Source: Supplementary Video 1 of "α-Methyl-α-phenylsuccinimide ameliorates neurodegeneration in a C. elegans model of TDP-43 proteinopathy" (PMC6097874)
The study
The authors look for compounds structurally related to the antiepileptic drug ethosuximide, screen them first in a Caenorhabditis elegans seizure assay, and then test a selected one in a worm neurodegeneration model.

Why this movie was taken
It belongs to the set-up of the seizure assay. Adult worms (unsynchronised, 1-3 days old) carrying a null mutation in unc-49, which encodes a GABA-A receptor, were pre-incubated for 2 h in liquid with a compound, here succinimide, the parent compound of ethosuximide. The pro-convulsant pentylenetetrazol (PTZ, 7 mg/mL) was then applied for 15 min, and head bobs (the head extends from the body, then shrinks back) were counted for 30 s. Single panel, ordinary light view, no fluorescent marker; one worm is in view. There are no labels, clock or scale bar. The succinimide dose, frame interval and playback speed of this movie are not stated, and the oval objects near the worm are not identified.

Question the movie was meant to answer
How do the head and body of a succinimide-treated unc-49 worm move after PTZ exposure?

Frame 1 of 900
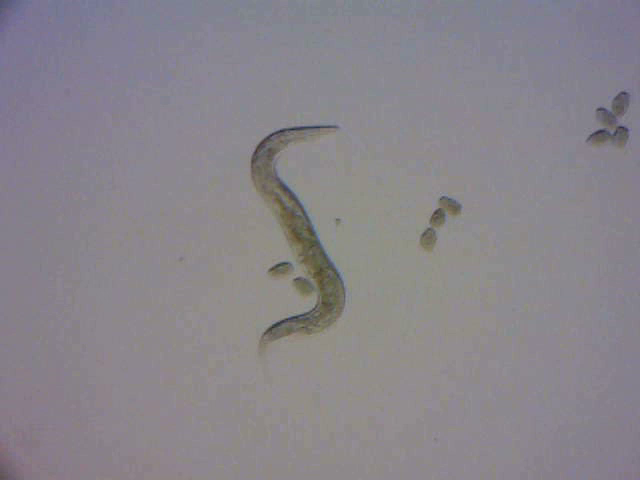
The system is the worm's locomotor circuit with one inhibitory arm removed. Longitudinal body-wall muscles run along the dorsal and ventral sides. Normally cholinergic motor neurons contract one side while GABA neurons relax the opposite side through UNC-49, a GABA-gated chloride channel on muscle. Without it, both sides can contract together and shorten the body, the known "shrinker" behaviour, although other work shows that slow bends can still alternate without this inhibition [PMC7986531]. In earlier work, PTZ gave these mutants repeated head bobs and a paralysed posterior, a bob being an extension and retraction of the pharyngeal region along the body axis [PMC6200019]. In that study ethosuximide suppressed the bobs, whereas succinimide, its core ring, gave no protection at 4 mg/mL. This worm may therefore serve as an inert-compound comparison, so bobs are a real expectation.

At this instant the worm holds an S-shaped posture, with opposite bends in its front and rear thirds. Muscle on opposing sides is therefore in unequal states along the body, so the worm is neither uniformly shortened nor rod-straight. The lower end seems to thin into a whip-like tail, so the upper, hooked end is probably the head. The granular, darker mid-body is intestine and gonad. The ovals nearby are probably laid eggs, judging by size and shape. A single posture cannot separate active bending from a held or paralysed pose, so head-bobbing remains untested.

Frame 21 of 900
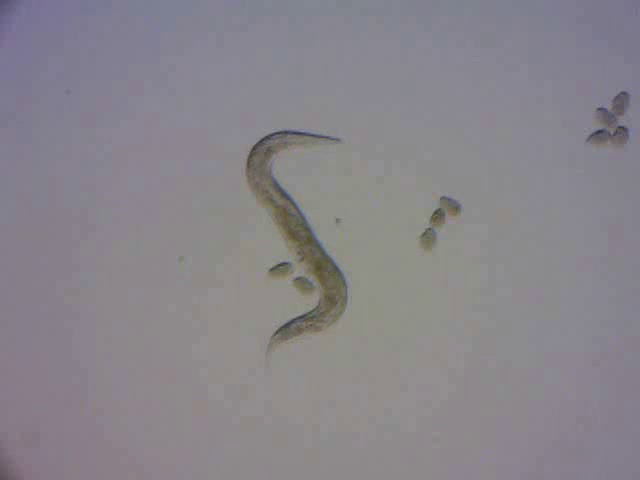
The worm is alive and still bending, so its posture is not a rigid paralysis. Against the stationary ovals, the presumed head swings slowly toward the inside of its hook, mostly late in the interval, while the front and rear bends bulge slightly further in opposite directions. The tail is drawn a short way up toward the body along its own curve.

This pattern suggests muscle on the inner side of each bend shortening more than muscle on the outer side, probably under cholinergic drive, so dorsal-ventral asymmetry survives without UNC-49. Stretch of the opposite muscle and circuits independent of this receptor may help maintain it. The tail's advance could be the start of a slow forward slide, or simply the ends drawing closer as the bends deepen.

The head neither thrusts out nor snaps back, so no head bob occurs here. The interval is too short to credit succinimide, especially without an untreated worm for comparison.

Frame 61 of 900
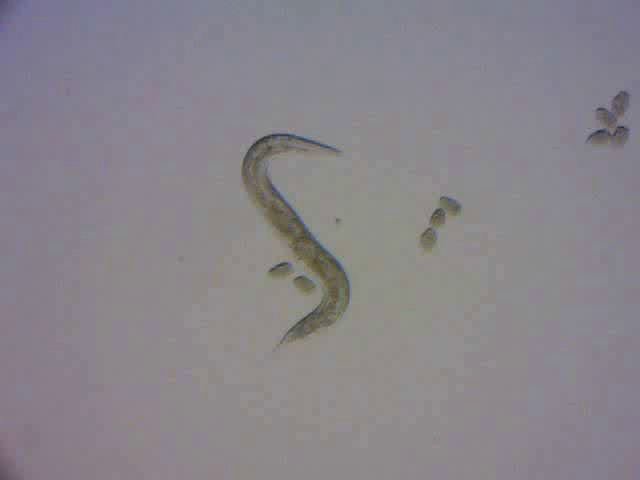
The worm keeps making a slow, continuous postural adjustment in which muscle contraction remains graded and local, without a burst. The presumed head tip swings further into its hook but barely advances along its own axis, while the front bend bulges slightly outward. The tail travels further toward the body, and its terminal curve flattens.

Because the tail moves more than the rear bend deepens, a slow forward slide absorbed by the front bend is now somewhat more likely than bending alone. Slight shortening of the whole body could also contribute. Inner-side muscle at the front is probably still shortening, while muscle asymmetry near the tail eases, so different regions change independently. Synchronous contraction of both sides would instead be expected to shorten the worm abruptly.

No extension and retraction of the head occurs, so there is still no head bob. That fits damped convulsions, but one worm over a short interval cannot attribute this to succinimide. The upper end also tapers finely, so its identity as the head remains provisional.

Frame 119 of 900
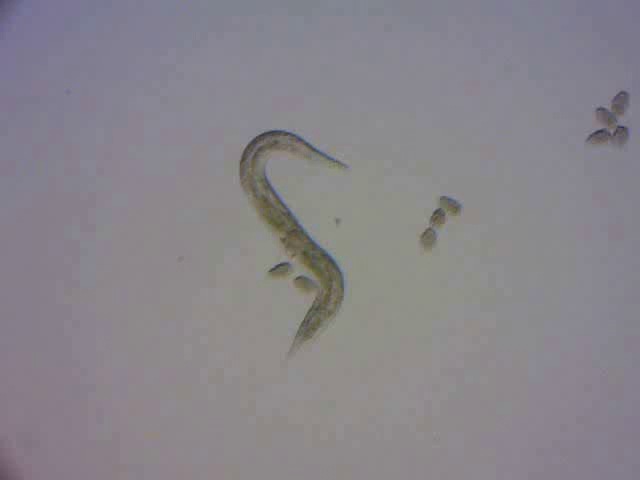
The worm is now easing its rear bend while still tightening the front one, so muscle tone is being redistributed region by region. The tail swings outward from its hook, mostly in the first half of the interval, then nearly settles. Muscle inside that bend is probably relaxing, or the opposite side taking up tension. Meanwhile the presumed head turns inward in small steps, early and late.

This sideways tail swing weakens my earlier reading of a forward slide, although slight creeping is not excluded. Neither end shortens abruptly, as simultaneous dorsal and ventral contraction would predict.

A rough bump becomes clearer at mid-body, on the side facing the nearest ovals. It is probably the vulva, revealed by a slight body roll or pushed out by vulval muscle; no egg emerges. If so, that side is ventral and the easing rear bend is a ventral one.

Still no head bob: the head steers without extending and retracting.

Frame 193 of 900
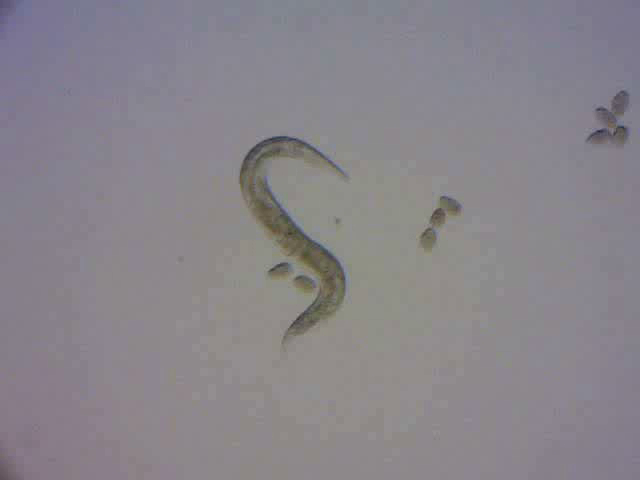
The worm reverses part of its last posture change: the rear bend, which had been easing, now tightens again, while the tail end forms a slight counter-curve and leaves its thin tip hooked the other way. Most of this reshaping comes around mid-interval, then slows. Muscle on the egg-facing side of the rear bend is probably shortening again, with opposite muscle taking over nearer the tip. Neighbouring segments can therefore still hold opposite states without UNC-49, presumably through cholinergic drive and stretch feedback.

The front arch settles gradually toward the hook's interior. The presumed head dips inward and lifts again in small, repeated sweeps. With them the nose reaches and draws back along its own axis about five times, roughly every 16 frames and by only a tenth of a body width or so. This is the first rhythmic extension and retraction. It could be a weak form of PTZ head-bobbing or the axial part of nose flexion, and the small size leaves both open. There is no abrupt whole-body shortening.

The mid-body bump becomes less distinct, which suggests a slight body roll or relaxing vulval muscle; no new egg appears. The bending is slow and reversible while the nose is already rhythmic, so head and body are doing different things.

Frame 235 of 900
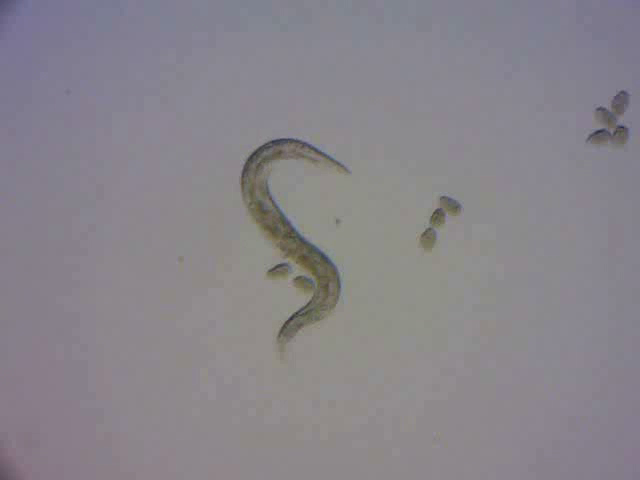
The worm works its two ends differently: the rear of the body shifts sideways as a held bend, while the presumed head makes small, quick reversals. The rear third slides gradually toward the nearest egg until its inner edge touches or overlaps it, although the rear bend hardly changes its angle, and the counter-curve before the tail sharpens. Muscle on the egg-facing side of the bend is probably holding its tension while the opposite side takes over near the tail, so neighbouring segments still carry opposite tension without UNC-49.

The presumed head tip dips inward and lifts outward several times, each swing well under a body width, while the front arch hardly moves. The nose also reaches and draws back along its axis about three times, roughly every 16 frames and by about a tenth to a fifth of a body width. Sideways reversals alone would resemble foraging sweeps, driven by separately innervated head muscles, and they modestly support calling this end the head.

A regular axial component is also what a head bob is defined by, so weak head-bobbing is now a serious reading. The rhythm is visible but small, and at this size nose flexion could contribute. Head muscle clearly remains excitable, so the worm is not generally paralysed.

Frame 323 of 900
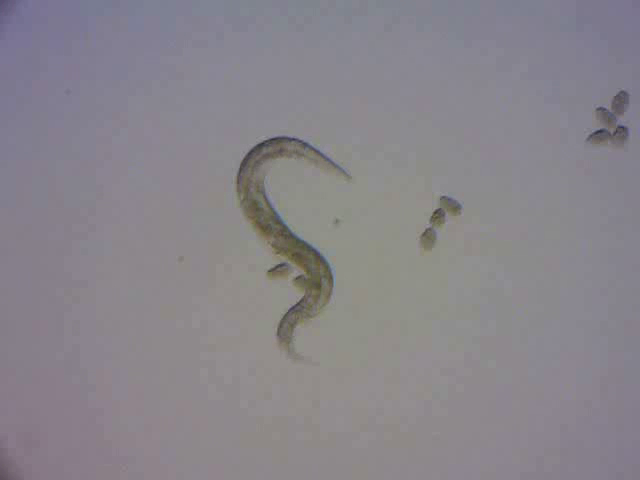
The worm extends its slow bending into the tail, where a shallow counter-curve becomes a clear hook opposite to the rear bend. The thin tip swings steadily away from the egg-facing side through the interval. The rear bend keeps nearly the same angle while the body slides across the nearest egg, which stays put. If the mid-body bump, now distinct again, is the vulva, ventral muscle is probably holding the rear bend and dorsal muscle shortening near the tail. Adjacent regions thus still hold opposite tension without UNC-49, and nothing suggests the synchronous, whole-body contraction of a shrinker response.

A bend growing at the tail could be the start of a backward-crawling wave, but the presumed head does not withdraw, so local posturing fits equally well.

The presumed head dips inward early and then keeps its place apart from a late small lift. The nose does not fall still: it continues to ripple in and out along its axis, by about a tenth of a body width, roughly every 16 frames. The sideways sweeps have quietened, yet the small axial rhythm persists, which favours an anterior burst rhythm over foraging alone. Its amplitude is too small to call an unmistakable head bob.

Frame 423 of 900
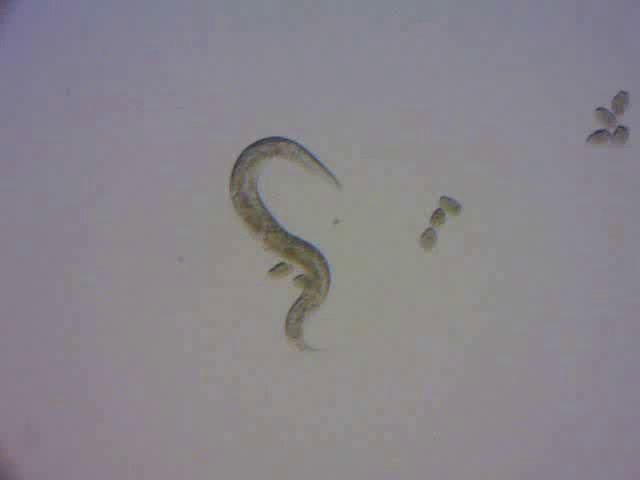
The worm resumes larger head sweeps while its tail is drawn up toward the body, so the earlier quiet was a pause in sideways movement rather than a lasting loss. The presumed head lifts outward by nearly half a body width, dips into the hook, recovers, then dips further with another partial recovery, mainly pivoting sideways. With these sweeps the nose reaches and draws back along its axis about five times, by roughly a tenth to a quarter of a body width. Extension and retraction of this kind is the defining movement of a head bob, although here it is small and mixed with turning.

The front arch bulges outward while the tail end approaches the rear bend, most noticeably late in the interval. The tail's approach argues against the backward-crawling wave I considered. A slow forward creep absorbed by the front arch would fit, as would redistributed bending. The alternating bends persist without an abrupt shrinker response, and opposing muscles therefore probably remain unequally active without UNC-49.

The mid-body bump softens again, probably through a slight body roll, with no new egg. The graded body movement alone cannot be read as damped convulsions, because the nose keeps its small rhythm.

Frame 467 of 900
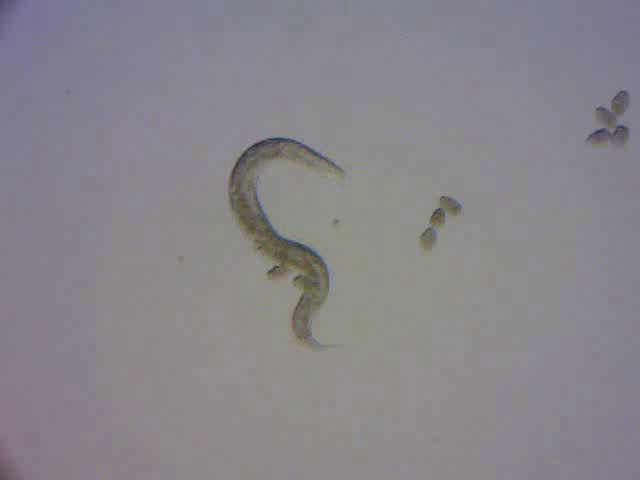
The worm now unbends its head end while the curve behind it spreads rearward to mid-body, so muscle tone keeps shifting in opposite directions along one body. The presumed head lifts slightly out of the hook, dips back, then swings steadily outward, loosening the bend behind it. Muscle inside the hook is probably relaxing while its opposite shortens. The tip travels mainly sideways; only a faint axial ripple accompanies it, so no distinct head bob stands out here.

Mid-body becomes more sharply curved and presses toward the eggs, most clearly late in the interval, so that it touches or overlaps the second of the two nearest eggs and begins to nudge it. The front arch is thus passing its curvature toward the middle of the body, whereas the rear bend keeps its place and eases slightly. That is the direction of a forward-crawling wave, not of a wave from the tail. The tail meanwhile swings gradually away from the egg-facing side.

The presumed vulval bump sharpens again, perhaps through body roll; no new egg appears. Bending remains graded, with no shrinker-like contraction.

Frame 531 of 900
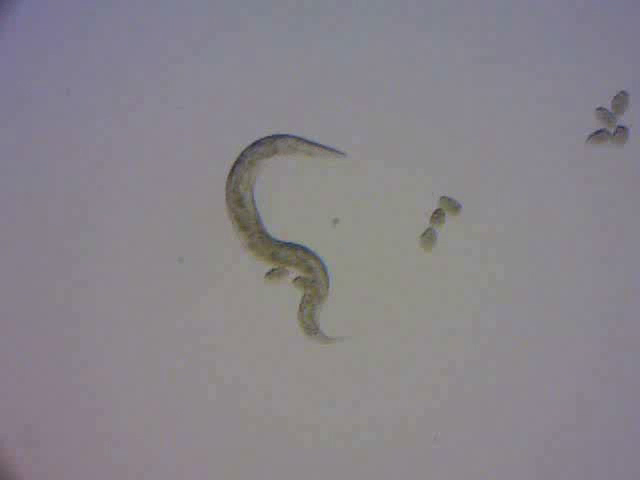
The worm continues to relax its head end out of the hook, in alternating steps, so the motor circuit is still producing small, two-way head sweeps. The presumed head dips inward, lifts, dips again and then lifts further, ending straighter than it began. Muscle on the inside of the hook is probably giving way to the opposite side in short turns. The tip mainly pivots sideways with almost no net advance, but it reaches and draws back along its axis about three times, by around a tenth of a body width. These small axial strokes could be weak head bobs; nose flexion during the turns remains possible.

Meanwhile the front arch loosens at the neck and curves more at mid-body, which shifts by about a quarter of a body width toward the eggs and pushes the egg it touches. The tail is drawn a little toward the body, while the rear bend and tail hook keep nearly the same angles. Curvature is therefore still passing from the front arch toward mid-body, with the posterior largely holding its shape.

The presumed vulval bump fades again, probably through slight body roll, without a new egg. Opposing bends persist throughout, with no shrinker-like shortening.

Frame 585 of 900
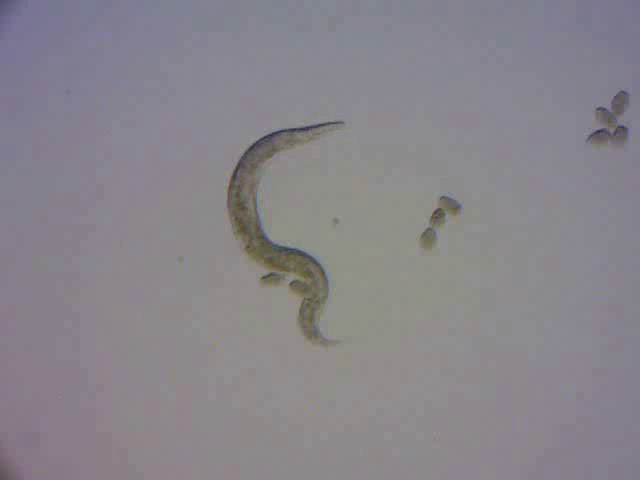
The worm carries its head right out of the hook, its largest one-way head turn for several intervals, so the neck is switching from one bent state toward the opposite one. The presumed head swings outward, dips back slightly mid-interval, then swings again until the neck is almost straight or bent slightly the other way. Muscle inside the hook is probably relaxing while the opposite side shortens; if the vulva is on the egg-facing side, this is dorsal giving way to ventral. Superimposed on the swing, the nose reaches and draws back along its axis about three times at 16-18 frame spacing, by about a tenth of a body width. A small rhythm riding on a slow turn suggests two drives acting on the head muscles, and the faster one could be weak head-bobbing.

The mid-body and rear shift slightly tailward, and the two eggs touching or beside the worm are nudged the same way while the distant eggs stay put. The body is therefore pressing on them, perhaps as recoil from the head swing or a small backward slip. The rear bend and tail counter-curve persist, so opposing muscles still hold unequal tension without UNC-49, with no shrinker-like contraction.

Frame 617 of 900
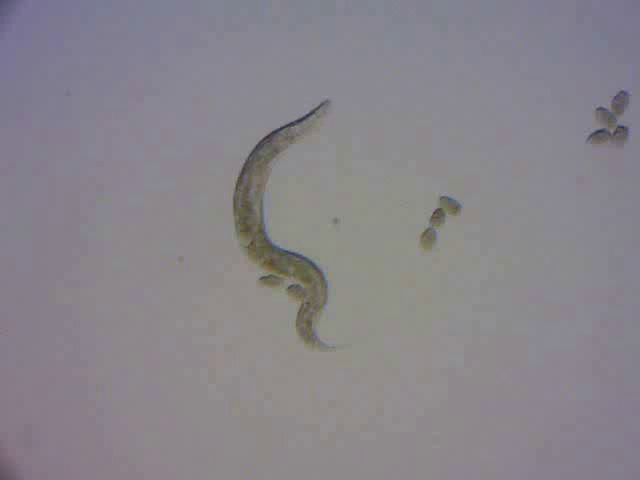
The worm completes the switch at its head end: the neck now bends clearly the opposite way from the front arch, adding a third alternating curve to the body. After a brief hold, the presumed head swings outward in steps, fast, then slow, then fast again, and the arch behind it opens and flattens. Muscle on the outer side of the neck is probably shortening (ventral, if the vulva faces the eggs), while dorsal tension in the arch eases. Head motor neurons can thus reverse a bend without UNC-49.

Such a head bend could start a head-to-tail wave for forward crawling, and the point where curvature reverses has moved from about 11% to 15% of body length behind the nose. The tail instead slips slightly tailward and the second nearby egg is nudged away from the body, while distant eggs stay put. The opening arch pushing the ends apart would explain this as well as backward crawling.

The swing is not purely sideways. The nose reaches out, then draws back along its axis by about a sixth of a body width near the end of the interval, one of the clearer axial strokes so far. It fits a small head bob, though the simultaneous turn leaves nose flexion possible. There is no shrinker-like shortening of the whole body.

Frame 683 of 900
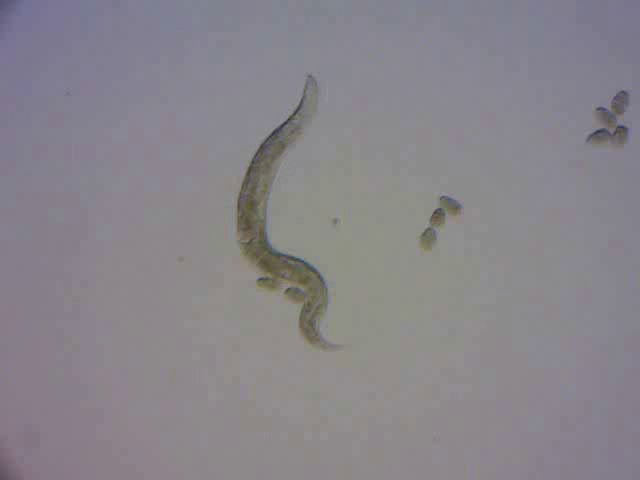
The worm deepens its reversed head bend and recruits more of the neck into it, so the switch in muscle tone is spreading tailward. The head swings outward overall: the nose curls early and partly uncurls, nearly pauses mid-interval, then turns more quickly at the end. The front of the arch straightens and the point where curvature reverses moves from about 15% to 20% of body length. Muscle on the outer side of the neck is probably still shortening, perhaps joined by stretch-coupled motor neurons behind it.

This gives modest support to a head-to-tail wave. The rear bend and tail counter-curve barely change and the body gains little ground, so it is not yet effective forward crawling.

The turned nose now looks blunt and pale beside the whip-like tail, strengthening its identification as the head. Its tip repeatedly reaches and draws back along its axis, about four times at 16-18 frame spacing and by a tenth to a fifth of a body width, while the slow turn continues. These small rhythmic strokes fit weak head bobs better than a single flexion would, since their timing hardly varies. The mutant's neck can evidently make a smooth reversal at the same time, with no shrinker-like contraction.

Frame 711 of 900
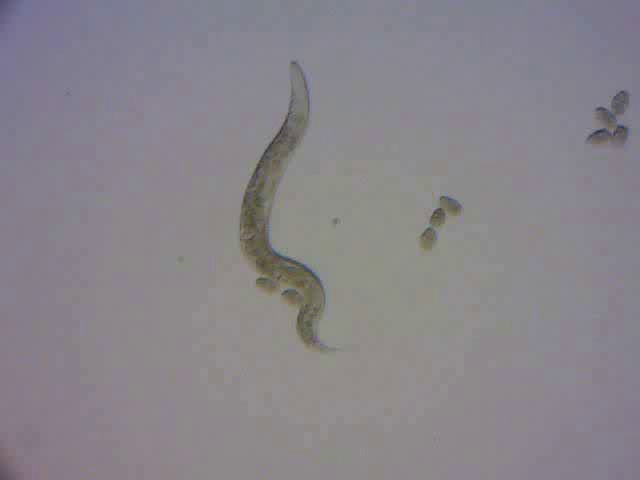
The worm carries its reversed head bend further and opens the front arch behind it, so muscle on the outer side of the neck (ventral, if the vulva faces the eggs) probably goes on shortening while tension on the opposite side eases. The head swings outward in small steps, hesitates around mid-interval, then makes its largest move at the end. The change in curvature reaches farther back along the neck, from about 20% to 26% of body length, in keeping with a slow head-to-tail wave.

The nose also reaches away from the body by less than a body width. Mid-body hardly advances, while the tail slips slightly the other way and the second nearby egg is nudged along. Straightening of the arch therefore explains the reach better than crawling, although slight relaxation and lengthening of the anterior body is possible.

The reach itself is not followed by a retraction, so it is not a head bob; the small in-and-out ripple of the nose is nearly lost in it. Opposing bends persist, with no shrinker-like shortening.

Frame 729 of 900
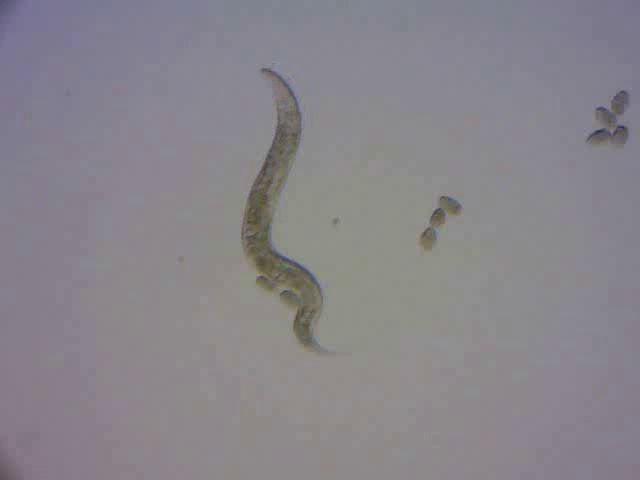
The worm completes its outward reach by curling the head further, so the contraction on the outer side of the neck (ventral, if the vulva faces the eggs) is probably still strengthening. After almost no movement the head turns in two steps with a hold between them, and the bend's apex moves slightly tailward, modestly supporting the slow head-to-tail wave.

The nose tip curls more sharply during the first step, partly relaxes through the hold, then curls again at the end. Such tip flexions resemble foraging movements, which head muscles can produce independently of the neck. The tip ends slightly nearer mid-body, but by far less than a body width and mainly because the neck curves; this does not complete the earlier reach as a head bob.

The rear bend overlaps the two nearest eggs more and the tail slips slightly backward, so there is still no effective forward crawling. No shrinker-like shortening appears.

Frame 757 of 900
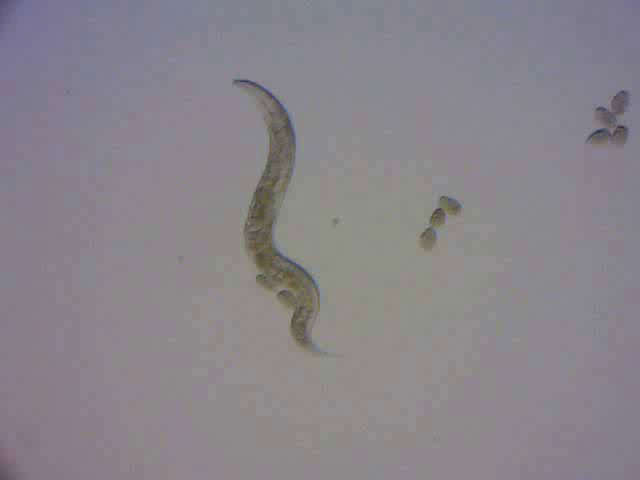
The worm passes its reversed bend farther back along the neck, which is the best support so far for a slow head-to-tail wave. The head curls onward in small turns, with a slight lift of the nose after the first and a hold before the last. The rear edge of the bend moves from about 34% to 40% of body length and the front arch flattens. Muscle on the egg-facing side (ventral, if the vulva is there) is probably being recruited segment by segment, by stretch-sensitive cholinergic motor neurons or by activity passed between neighbours.

The wave yields little thrust: mid-body holds its place, while the rear bend and tail keep their positions along the body, drifting slightly toward the egg-facing side and nudging the second egg. Front and rear are thus poorly coupled. A paralysed posterior is the known partner of head bobs in PTZ-treated unc-49 worms [PMC6200019], and this held rear would fit it.

The nose ends somewhat closer to mid-body along a curving path, mostly because the neck bends, and its small axial strokes stay within about a tenth of a body width. No shrinker-like contraction appears. The wave shows that coordinated bending can proceed in the front half without UNC-49 after PTZ; whether succinimide allows this is untested here.

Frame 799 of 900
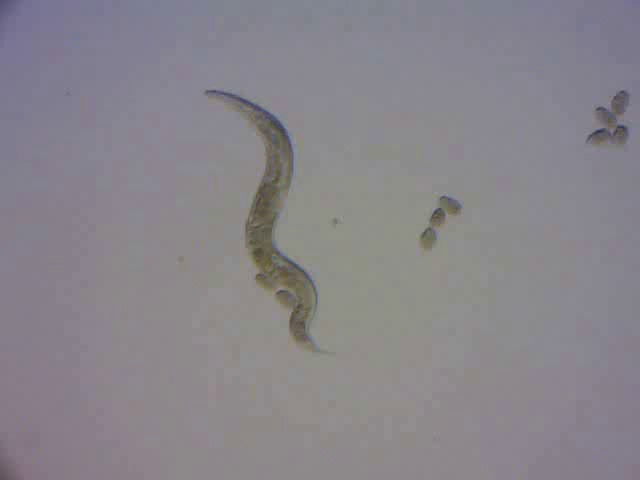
The worm carries its head farther out on the reversed bend while adding quick nose flexions, so neck posture and head tip appear to be driven partly independently. The head swings outward at first, holds, then dips toward the egg-facing side, lifts, dips again and partly lifts, while the neck behind it changes far less. This back-and-forth resembles foraging, probably produced by alternating activity in the head muscles, but the nose also draws back along its axis once by about a tenth of a body width, so a weak bob is mixed in.

By the end the nose segment is straighter and the sharpest curvature lies slightly farther back in the neck, with the rear edge of the bend near 44% of body length. Anterior muscle is thus probably easing as muscle behind it shortens, which modestly extends the slow head-to-tail wave. The tail draws in by far less than a body width and mid-body nearly holds its place, so propulsion remains weak.

The nose reaches outward mainly as the head uncurls. The head region in front of the intestine also begins to look slightly shorter, which could be contraction on both sides of the head or the head tilting out of the focal plane. Opposing bends persist without abrupt shrinker-like shortening.

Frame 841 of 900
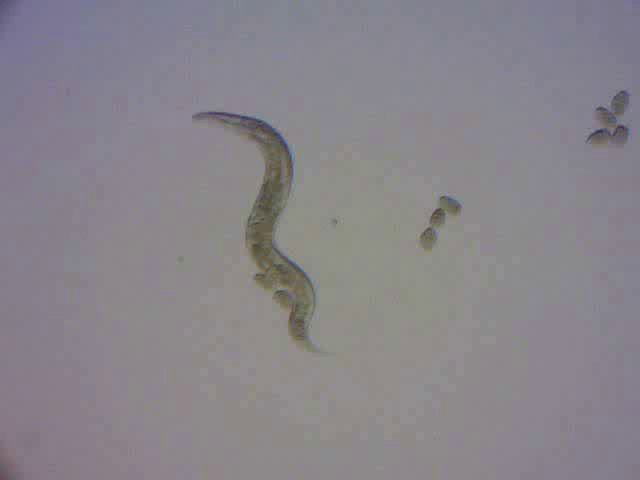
The worm deepens the bend in its neck while the rest of the body nearly holds, so muscle on the egg-facing side (ventral, if the vulva is there) is probably still shortening behind the head. The head turns toward that side in steps: a quick first turn, a near-hold, a nose dip, a partial lift, then another turn that settles. The lift comes mostly from the nose uncurling while the neck stays bent, again suggesting separate control of head and neck muscle.

By the end the head is fairly straight ahead of a tighter neck curve. The rear edge of that curve moves only from about 44% to 46% of body length, so the head-to-tail wave is stalling near mid-body: the bend grows more than it travels. Behind it the rear bend drifts only slightly toward the egg-facing side, nudging the second egg. A posterior that does not take up the wave fits the paralysis reported there after PTZ, though poor coupling is enough to explain it.

The nose reaches slightly farther out and then begins to draw back. The head region in front of the intestine continues to shorten, by about a tenth. Slow contraction of both sides of the head would do this, and so would a head tilting out of the focal plane. It is gradual, unlike a shrinker response, and cannot isolate succinimide's effect.

